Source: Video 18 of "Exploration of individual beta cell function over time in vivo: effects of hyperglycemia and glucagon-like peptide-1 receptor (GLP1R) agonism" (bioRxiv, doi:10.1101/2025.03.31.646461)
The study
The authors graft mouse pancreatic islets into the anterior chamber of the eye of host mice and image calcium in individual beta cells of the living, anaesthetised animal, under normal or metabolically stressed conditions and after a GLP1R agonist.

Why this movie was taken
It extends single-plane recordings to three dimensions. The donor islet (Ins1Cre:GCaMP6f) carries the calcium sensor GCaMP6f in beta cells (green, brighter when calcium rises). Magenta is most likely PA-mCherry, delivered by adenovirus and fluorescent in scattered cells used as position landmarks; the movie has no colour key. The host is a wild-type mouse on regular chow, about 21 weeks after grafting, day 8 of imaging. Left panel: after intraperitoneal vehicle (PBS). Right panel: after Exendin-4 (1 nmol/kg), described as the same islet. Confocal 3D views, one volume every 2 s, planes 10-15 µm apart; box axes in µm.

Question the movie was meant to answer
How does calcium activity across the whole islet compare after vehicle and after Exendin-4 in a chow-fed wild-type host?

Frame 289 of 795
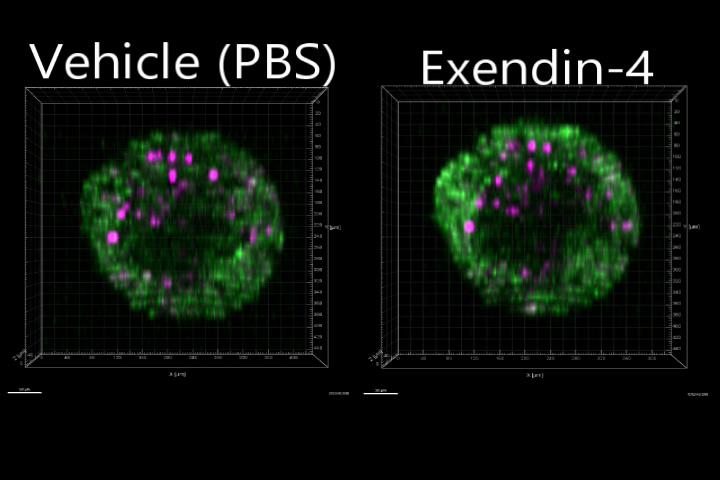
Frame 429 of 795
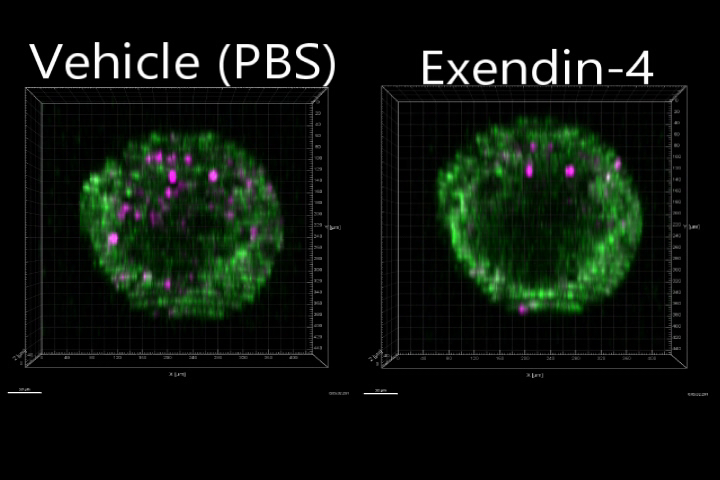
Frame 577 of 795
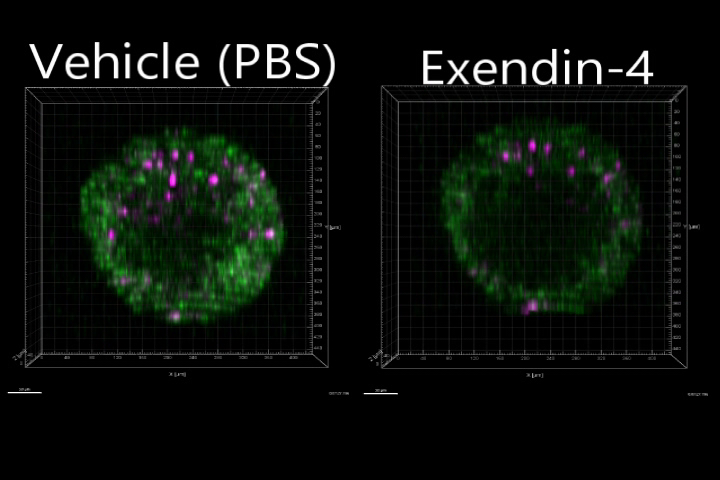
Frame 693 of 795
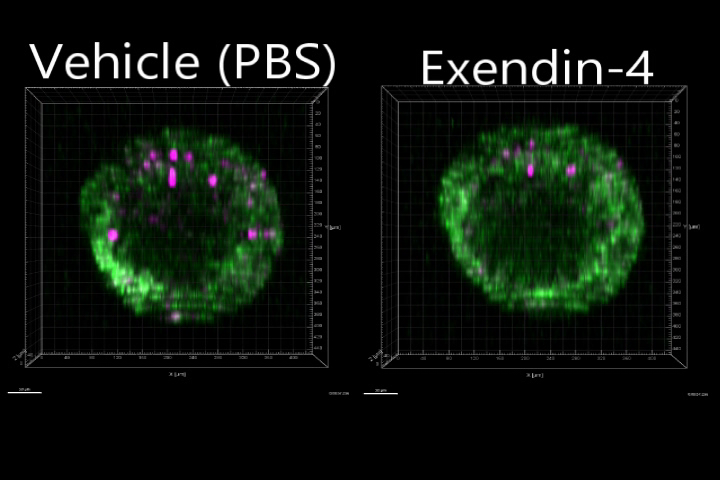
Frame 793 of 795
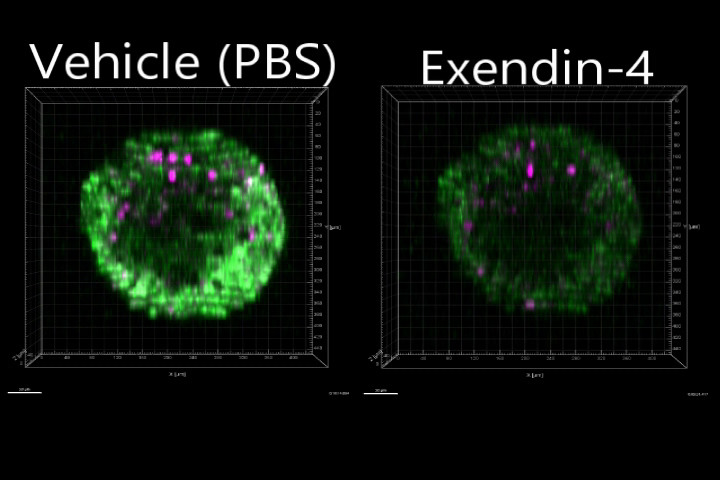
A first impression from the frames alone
One sector of beta cells fails to reset between waves and appears to seed the next wave. Seen: at frame 693 most of the islet is near baseline, but a crescent along the lower leading flank is still strongly active. At frame 702 activity has climbed the same flank while the far flank is dim; the far flank fires later (kymograph, near frame 712). The preceding wave travelled the opposite way, from the far flank. Known: in coupled excitable tissue, a region that stays depolarised can re-excite neighbours once they leave refractoriness. Inference: this may be a local prolonged burst handing activity back to recovered tissue, a re-entry-like event rather than a fresh pacemaker start. It is the clearest such case in the sheets. A sector that truly dipped between sampled volumes and refired would look similar.

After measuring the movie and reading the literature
Cells that stay on before the next wave
In one of 23 gaps between calcium waves in an islet imaged in a living mouse, a patch of insulin-producing beta cells at the edge stayed active while the rest went quiet, and the next activity spread from beside that patch; whether the patch caused it is untested.

Waves of calcium in an islet normally end everywhere before the next begins. In the vehicle recording of this islet, 1 of 23 gaps breaks that rule. Whether it made the next wave start is untested: that needs faster volumes, voltage imaging and interference with the crescent or with coupling, none possible here.

Seen: after the wave at frames 669-684, a crescent on the lower left edge stays bright through frames 685-704 while the rest goes dark. Its central sectors never fall below 0.59 of their range while the right half is near zero. The gap floor is 0.59, against at most 0.19 in the other 22 gaps; an unbroken patch of 1512 pixels stays above half, against at most 41. The proposed refutation, a return to baseline, is not met at 2 s sampling. The paper's per-cell raster shows rows bridging two waves at the matching time, which supports real cells.

Also seen: the crescent holds for about three volumes, then activity climbs the left flank over two, while its other side stays dark until the whole islet fires at frame 705. The flank that refires first had switched off more completely. That fits recovery deciding the direction, but this is inference.

Against seeding: the following wave started at the same place after a complete reset (floor 0.03), so this sector can lead without staying on. Origins had already left the usual flank; only 2 of the last 11 waves began there. The whole-islet wave came close to its due time (8 volumes against 9-10). In 12 of 22 ordinary gaps the highest trough also lay near the next origin.

Elsewhere, 10 of 56 gaps in the two vehicle/Exendin-4 3D movies had a floor of 0.40 or more. Order was measured in 7: nearer sectors fired earlier in 6, the reverse in 1, and only 3 are clean, namely this one, HFHS vehicle v159-164 and the Exendin-4 panel of this islet at v62-66, where the same sector is partly active. Single-plane chow movies gave 1 of 77 gaps, at a recording's end.

Re-entry in the strict sense is not seen; no front circulates. A chance coincidence of a long local burst with an independent start is the main rival.

The authors plot the event in Fig. 4Ki without comment. The nearest paper opened reports wandering wave origins in isolated islets; what is left as new is a sector staying active through the silent phase in vivo. The observation stands; its role is about an even bet.

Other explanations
1. Independent pacing, about 30%: a long local burst coincides with a wave starting nearby. For: wandering origins, v185 starting at 210 deg after a full reset, near-normal interval. Against: contiguous front and early refiring of the left flank.
2. Dip and refire between volumes, or fast bursting averaging high, about 10%: the partial dip at v172 (0.59-0.71; 0.42-0.46 at the crescent's edges) leaves room. Against: falls elsewhere take about two volumes and five volumes in a row stayed high.
3. Different cells at different depth in the 3D view, about 5%: cannot be tested in a rendered movie. Against: the per-cell raster shows the bridge in several row groups. The blob test is partly circular.
4. Movement, focus or display, about 3%: against, landmarks stay put, the mirror flank is dim in the same frames, and volumes are not copies. Red follows green and is no control.
5. Injury or calcium overload, about 2%: against, the crescent is at 0.01-0.10 by v181-182 and oscillates again.

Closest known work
Nearest, PMC11820133 (passages opened): 3D light-sheet of isolated islets; peripheral leaders, wave axis changes substantially in 57% of 25 islets, and cells that depolarise first are less stable than those that also repolarise first. Same: wandering origin, separable start and end of activity. The wandering origin here is thus known. Left as new: a sector that stays on through the silent phase, in vivo, next to the start of the following activity.
PMC5743929 (passages opened): slices and model; changing confined regions of high excitability trigger waves. No persistent seed in the passages read.
PMC6624746 (passages opened): excitable networks and slices; spiral waves cited for astrocytes only in those passages.
PMC8139480, PMC3855743, PMC9007585, PMC11820101: openings only. Searches cover titles and abstracts of open papers, so absence is weak evidence.

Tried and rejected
A first pixel-floor count included the right panel; redone on the vehicle panel. Suspected smaller case at v105-110 falls to 0.14 and is not a case. Red as motion control rejected. Video 17 floors (0.24-0.63) rejected: drifting baseline. Video 19 Exendin-4 v68-72 opposes seeding: floor 0.56 but far side fires first (rho -0.62). Not measured for order: 18 Exendin-4 v73-75 (0.40), 19 vehicle v168-174 (0.43), 19 Exendin-4 v167-170 (0.94). First video 7 run failed on empty sectors; redone, 22 gaps, floor at most 0.21. The wording "commoner in HFHS" was dropped: one islet per diet, and the paper already reports incomplete waves there.

